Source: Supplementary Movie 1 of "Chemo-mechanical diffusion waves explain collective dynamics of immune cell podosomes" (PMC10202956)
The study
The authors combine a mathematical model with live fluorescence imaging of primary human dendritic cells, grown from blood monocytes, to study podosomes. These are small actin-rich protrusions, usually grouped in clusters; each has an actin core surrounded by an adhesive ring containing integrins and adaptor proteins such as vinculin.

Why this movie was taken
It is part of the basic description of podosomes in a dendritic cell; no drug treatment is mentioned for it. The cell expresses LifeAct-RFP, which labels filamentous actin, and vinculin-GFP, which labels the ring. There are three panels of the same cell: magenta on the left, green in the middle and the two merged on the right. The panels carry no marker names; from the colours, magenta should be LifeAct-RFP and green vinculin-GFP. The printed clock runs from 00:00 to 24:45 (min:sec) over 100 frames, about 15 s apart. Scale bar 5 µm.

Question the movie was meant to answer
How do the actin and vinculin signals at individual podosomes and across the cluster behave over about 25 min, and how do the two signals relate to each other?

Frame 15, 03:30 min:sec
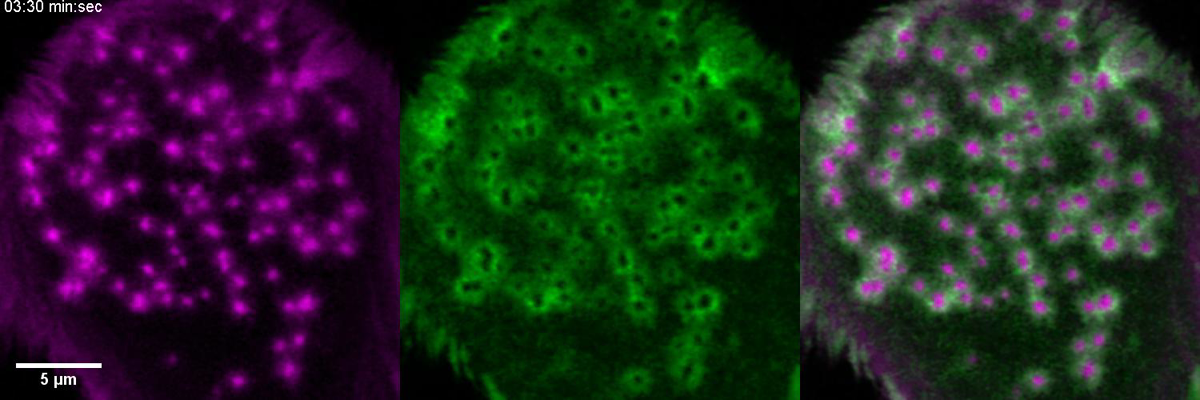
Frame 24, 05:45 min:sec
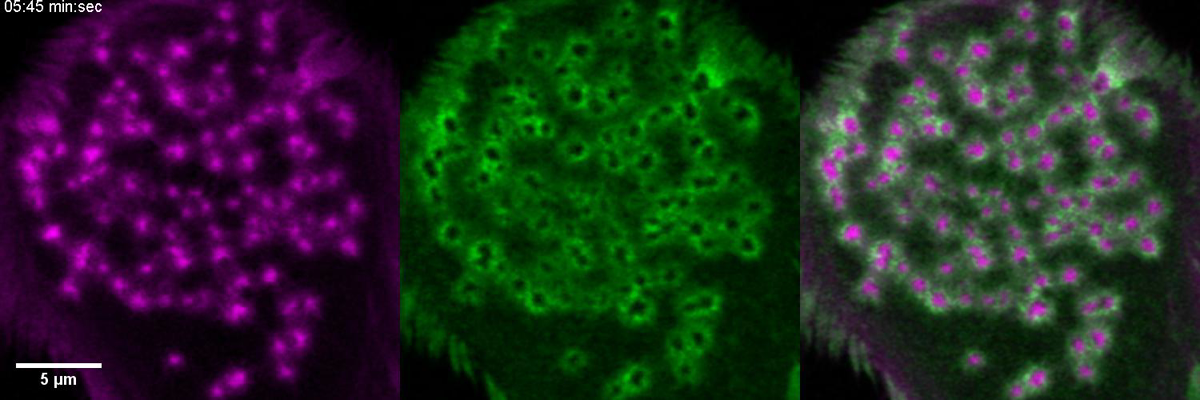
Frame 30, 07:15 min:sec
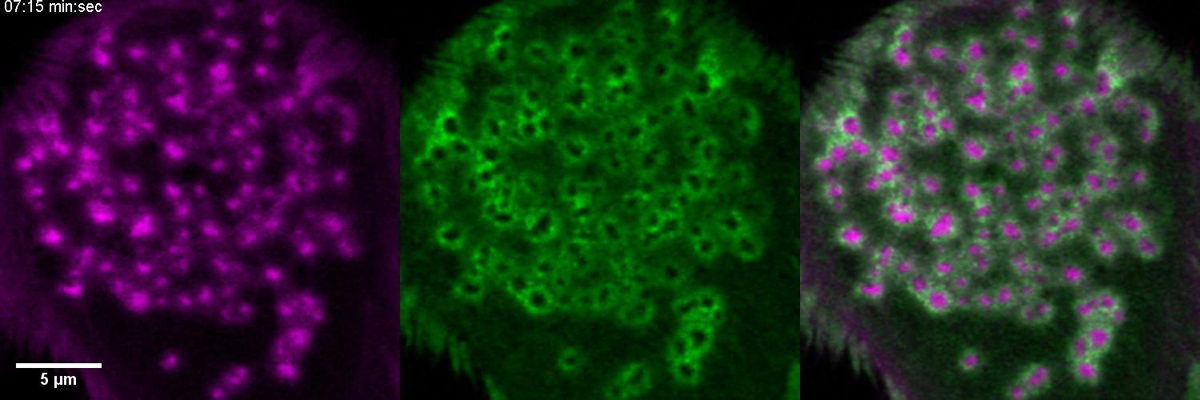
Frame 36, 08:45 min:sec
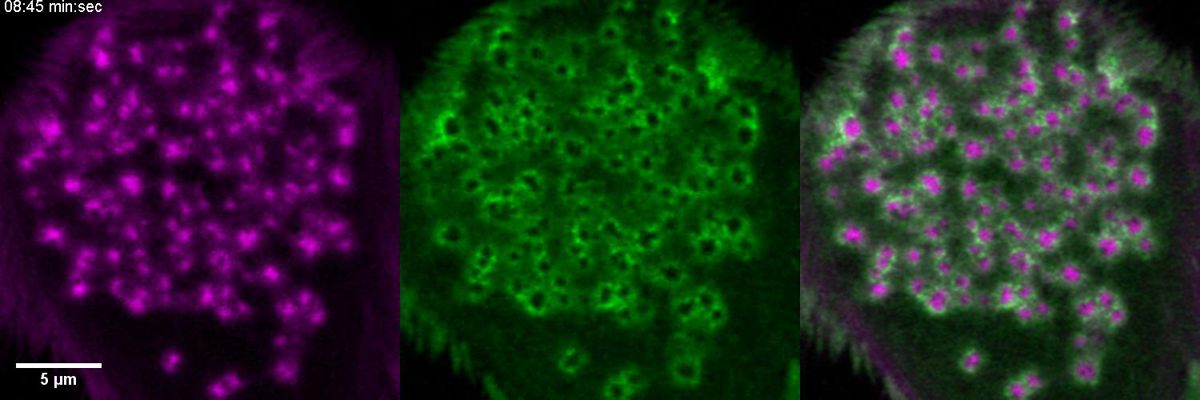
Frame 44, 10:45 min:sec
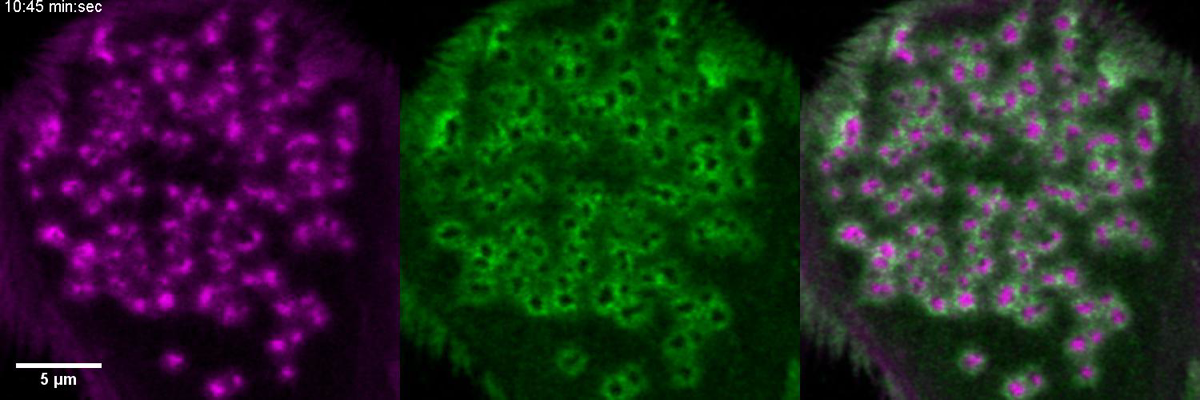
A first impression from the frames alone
An edge podosome stays strong for many minutes while interior cores last a minute or two. In nearly every sampled close-up from about frame 9 to frame 66, a strong core is present at about the same place at the left edge, changing from round to lobed (about frames 54-57) and then elongated. Over the same period nearby interior cores form and break up repeatedly, with strong states averaging under two minutes. Inference: podosomes at the cluster boundary, with neighbours on one side only, may be stabilised by fewer competitors for actin or by asymmetric cable tension. Edge position would then set lifetime, which the neighbourhood-based description in the notes misses.

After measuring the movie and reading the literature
One edge podosome persists; edge rule not shown
In one immune cell, one actin-rich foot at the left edge of a cluster stayed bright for about 15 minutes, but most edge feet did not, some interior feet also persisted while flickering, and a second cell showed no longer lifetimes at the edge.

What could not be tested comes first: cause. Nothing here measures actin competition or cable tension, and no neighbours were ablated. The test the claim most needs, lifetime against edge distance, ran in two cells and was null in both; the second is weak because arrows overlie the image.

The individual case is real: one podosome in one cell. Every frame shows one core in one vinculin ring from about frame 9 to 70, changing from round to lobed to elongated, nearly vanishing at 76-83 and recovering. Its intensity stays above 174 in frames 9-66, its 62-frame strong run is second among all tracks, and a fixed window without tracking agrees. A succession of short-lived cores was not seen in that window, and drift does not explain it.

The contrast is not what it seemed. It sets an edge core's brightness against the apparent break-up of interior cores, but interior cores dim and recover in place; six more than 2 um inside persist 15-24 minutes. Median lifetime is 3.75 min at the edge and 3.5 min deep inside. Typical edge strong states are also under two minutes. Only 2 of 136 outermost tracks match the chosen one.

Some measurements go the other way. Long tracks are 20 of 288 at the edge and 2 of 41 deep inside. Mean longest strong runs are higher at the edge in both the left and right halves, pooled p between 0.016 and 0.13 after background subtraction, and runs relative to each core's own mean favour the edge. Snapshot lifetimes favour the edge until density is removed. Left-right position predicts raw runs better than edge distance, but weakens after background subtraction. In Movie 4, interior cores are brighter and steadier, though its edge mean exceeds its middle band. So an edge effect on strong-state duration in this cell is possible, at about one in ten; an edge effect on lifetime is not supported.

The source's five main figures do not separate edge from interior; supplementary captions were read, their images were not. The nearest paper opened, PMC4179490, already has transient cores at persistent sites in dendritic cells; PMC5802837 has a distinct, more dynamic peripheral class in macrophages. What is left is one unusually long strong core, best read as ordinary variation selected by eye.

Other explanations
(1) Edge position prolongs the strong state, about 12%. For: within-half means above; 5-7 of 8 sectors positive depending on threshold; relative (own-mean) runs fall with distance (rho -0.32, p=0.0007, n=113, not density-corrected); 20/288 v 2/41 long tracks; three of four later snapshot tests nominally significant on overlapping tracks... all four at frames 41, 61, 76 and not 26 are p=0.001, 0.044, 0.007 and 0.21. Against: lifetime null; longest run v distance null; CV v distance null (rho -0.05); density removes the snapshot trend. Movie 4: lifetime null, inner cores brighter and steadier (rho 0.30 and -0.22), longest run slightly longer inside (rho 0.15), though its edge mean (0.78 min) exceeds its middle band (0.40) and is below its interior (0.96).
(2) Low local density rather than edge, about 10%. For: density v life down to rho -0.56, -0.52 after distance is removed; isolated podosome (173,358) has a 60-frame background-subtracted run. Against: linking bias acts the same way; density v CV is negative, so sparse cores fluctuate more, not less; that isolated podosome dims strongly early on.
(3) Successive short-lived cores, about 5%: not seen in the every-frame montage in frames 9-66; possible across the near-loss at 76-83; lobes suggest remodelling.
(4) Drift, saturation or splice artefact, about 3%.

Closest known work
PMC4179490 (opened at passages), nearest: mouse dendritic cells; actin cores average 196 s, integrin frameworks outlast them, about 17% of sites host the return of a core. Same: persistent sites, transient cores. Differs: no edge comparison in passages read; left as new is one unusually long strong core.
PMC5802837 (opened at passages): macrophages; larger, highly dynamic precursors at the periphery, smaller successors inside; control lifetime 9.9 min. Same: position-dependent classes. Differs: periphery more dynamic, opposite to the proposal.
PMC5062568 (opened at passages): dendritic-cell clusters and flows; no edge lifetime in passages found.
PMC10202956: source. Searches 24-26 and 33-35 showed no title or opening on edge-set lifetime.

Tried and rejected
Lifetime v edge distance: null. Snapshots: edge trend, lost with density. Raw strong runs: largest edge excess in the left half, small on the right. Background-subtracted runs: edge excess in both halves and most sectors, pooled p 0.016-0.13. CV v distance: null. Relative runs: favour edge, not density-corrected. Movie 4: lifetime null, interior brighter and steadier. Fixed ROI: the site's steadiness survives. First distance script failed, rerun in 13. Text false tracks in a check, masked afterwards. Few tracks lie beyond 3 um (41 of 450), so interior power is low.

